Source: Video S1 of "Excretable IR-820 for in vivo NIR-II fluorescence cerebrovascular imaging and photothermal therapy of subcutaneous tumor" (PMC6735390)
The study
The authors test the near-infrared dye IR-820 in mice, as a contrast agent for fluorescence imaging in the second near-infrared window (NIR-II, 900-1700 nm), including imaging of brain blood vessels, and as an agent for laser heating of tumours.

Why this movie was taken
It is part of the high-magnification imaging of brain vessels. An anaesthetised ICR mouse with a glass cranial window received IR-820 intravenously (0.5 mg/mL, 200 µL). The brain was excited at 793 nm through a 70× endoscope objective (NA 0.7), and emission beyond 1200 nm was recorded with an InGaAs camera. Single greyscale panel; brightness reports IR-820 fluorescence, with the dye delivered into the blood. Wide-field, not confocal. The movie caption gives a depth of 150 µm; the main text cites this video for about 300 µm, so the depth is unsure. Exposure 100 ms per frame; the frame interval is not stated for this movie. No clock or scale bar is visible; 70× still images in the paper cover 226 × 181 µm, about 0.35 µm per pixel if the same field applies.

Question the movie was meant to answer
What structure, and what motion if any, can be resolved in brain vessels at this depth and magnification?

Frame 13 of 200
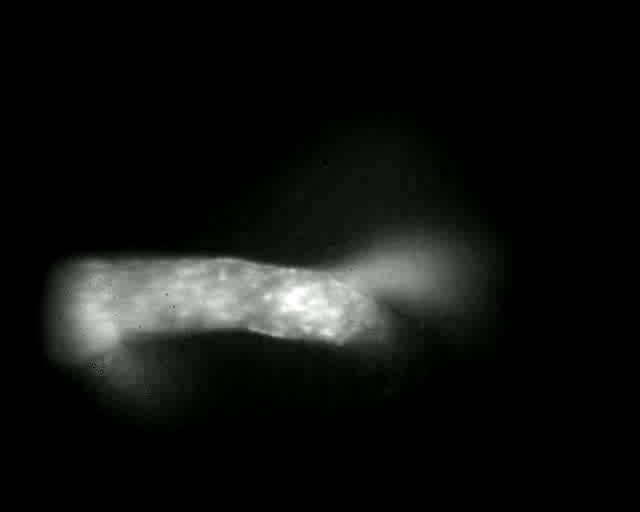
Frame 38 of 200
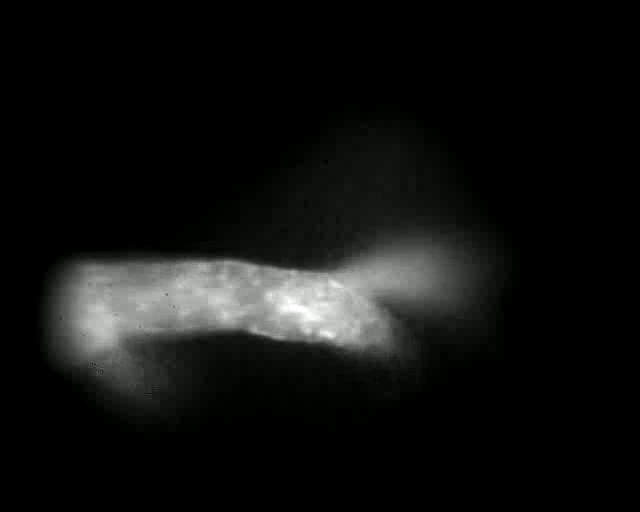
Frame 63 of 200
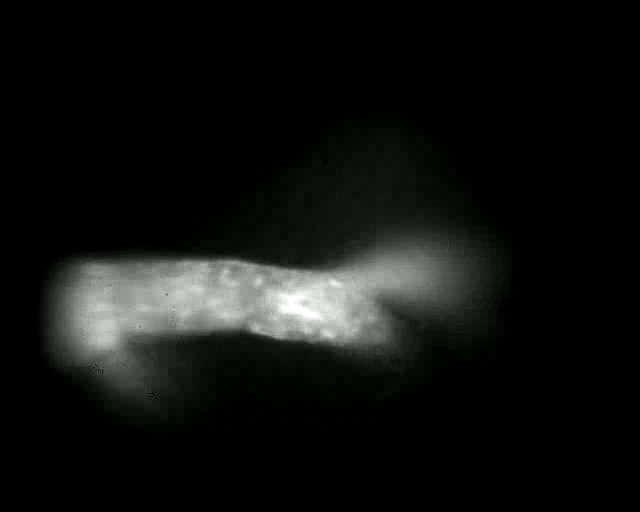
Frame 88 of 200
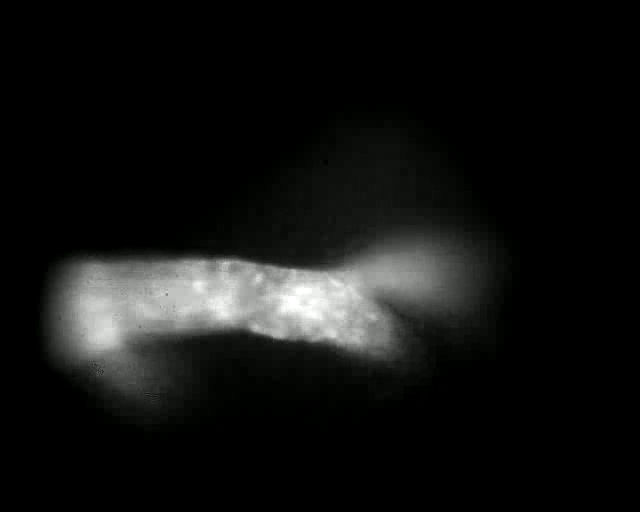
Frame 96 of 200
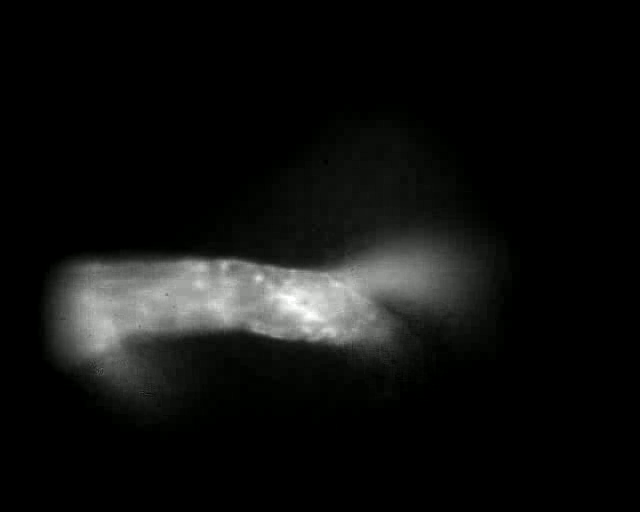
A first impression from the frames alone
One punctum seems to migrate across the vessel until it becomes the upper-wall spot. Seen: a compact spot sits clearly inside the upper wall at frame 6. Spots at nearly the same axial site lie progressively nearer the wall at 35, 57, 80, 97 and 114, and reach the outline by 137-146. The wall itself moves much less, and the net approach is roughly 4-5 µm if the stills' field applies. The notes treated the upper-wall spot as a new site clearing by 121; it may instead be the early spot. Inference: in a rigid roll of a cylinder, a site near the outline should shift least in projection, yet this one seems to shift more than the spots deeper inside the outline. That leaves local torsion, a tilt, or a cell moving around the circumference (adherent leukocyte or perivascular cell). The nearly pure transverse path argues against passive carriage by flow. Continuity is judged from sampled frames, so successive focusing of neighbouring sites remains possible.

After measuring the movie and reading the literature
Some bright spots creep across a brain vessel
In one mouse brain vessel a few bright spots drift slowly sideways in the same direction, towards one edge, while most neighbouring spots stay still; one of them probably accounts for the bright spot that later sits on the edge, though a hand-over between two spots cannot be excluded.

The vessel, about 25 um wide, carries a lasting pattern of bright spots 2.5-3 um across. The pattern belongs to the tissue: in the jerk after frame 181 it moved with the vessel outline to within a pixel until frame 194.

The first reader saw a spot inside the upper wall at frame 6 reach the wall by about frame 140. A displacement of that size is there: about 14 px, 5 um, while the outline moves 1-1.5 px. It drifts before frame 58 and after frame 66, so two fixed sites fading in turn are a poor account.

Whether it is one spot cannot be settled. Between frames 55 and 66 single-frame positions scatter and then step towards the wall, frames show streaks and stacked blobs, and an automatic linker loses the spot at frame 60. Two neighbouring moving sites fit better than one free mover, but the same is true of spots that show no hand-off. I put one spot at 50% and a hand-off at 40%.

The spot is not alone. In unselected tracking, 5 of 14 upper-half tracks move towards the upper wall and none the other way; none of 10 lower-half tracks moves. The movers are 4-5 objects within about 25 um of vessel, and they are the brighter ones. But 3 of 8 upper tracks in that stretch stay below the threshold. Two movers 20 um apart turned by matching angles to about frame 130, yet their whole-track rates differ, 16.2 against 10.7 degrees per 100 frames. Beyond the tracked range, one low spot near the branch also moved up.

So a rigid roll is disfavoured, and a sliding sheet remains possible only if the still spots lie at another depth. The reader's point that this spot moves more than spots deeper inside the outline holds for the lower half, not for its moving neighbours. Discrete bodies on the wall are the leading account (about 40%), sheet or torsion about 25%, optical parallax about 15%. These causes are untested: there is no label, no depth section and no stated frame interval. At an assumed 0.1 s per frame the rates are of the order of published crawling speeds (PMC8485030).

The paper prints one still of this vessel and no motion across it, and I found no counterpart in print. One vessel, one animal; the 25x movie cannot test it. A modest lead.

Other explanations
1. Discrete wall-associated bodies moving individually (crawling cells, platelets, dye-laden granules or one extended cell carrying several): about 40%. For: movers interleaved with static tracks and brighter. Against: shared direction; no label.
2. Coherent sliding or local torsion of a wall layer, static texture lying at another depth: about 25%. For: B and D turn by matching angles in three intervals to f116-132 (4.6/4.0, 5.9/5.9, 4.8/4.9 deg). Against: whole-track rates differ (16.2±0.6 against 10.7±0.5) and 3 of 8 upper tracks in that stretch are below threshold.
3. Focus or optical parallax between layers: about 15%. For: wall slope rises 0.107 to 0.139 at x 200-240; depth is unmeasured. Against: it does not rise at x 250-300, and out-of-focus branches hold within about 1 px.
4. Rigid whole-vessel roll or tissue tilt: about 5%. Against: 0 of 10 lower tracks move, rates unequal. For: matching B and D angles; the x 370 spot.
5. Fixed sites only, or camera pattern, illumination or compression: about 10% together. Against: puncta follow the vessel within 1 px in the jerk through f194; slopes within segments. For: compression blocks blur single frames.
6. Passive carriage by flow: under 5%; motion is mainly transverse.

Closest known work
PMC8485030 (opened) is nearest: patrolling monocytes crawl on endothelium, brain included, about 9-17 um/min in venules, 36 um/min in healthy carotid. Same: slow wall-associated motion of similar order if a frame is 0.1 s. Differs: single labelled cells followed for minutes. 
PMC3603207 (passages opened): neutrophil crawling scored relative to flow, by cell. 
PMC7086344 (keyword passages opened): ICG NIR-II microscopy of macaque cortex; nothing relevant at those keywords. 
PMC10503216 and PMC13171100 not opened (titles only). 
Left as new: 4-5 unlabelled spots drifting the same way across one vessel. If they are cells, this would be a case of known crawling. Searches for circumferential or torsional wall motion gave no match.

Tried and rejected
Ridge tracker locked on the rim for A and B. Naive peak tracker jumped between C and B after f100. The synthetic hand-off control separated models only for fixed sites. Roll models penalise A partly because angle is ill-conditioned near the outline. Equal-angle sheet motion, my first leading reading, was weakened by unselected tracking. Upper-half pattern correlation falls to 0.56 at 150 frames, lower 0.88. Spot FWHM 7-9 px, 2.5-3 um, near the stated resolution; the late rim spot is 11 x 6 px. Block displacement was noisy, with upward sums mainly at y 283-293, x 190-270.

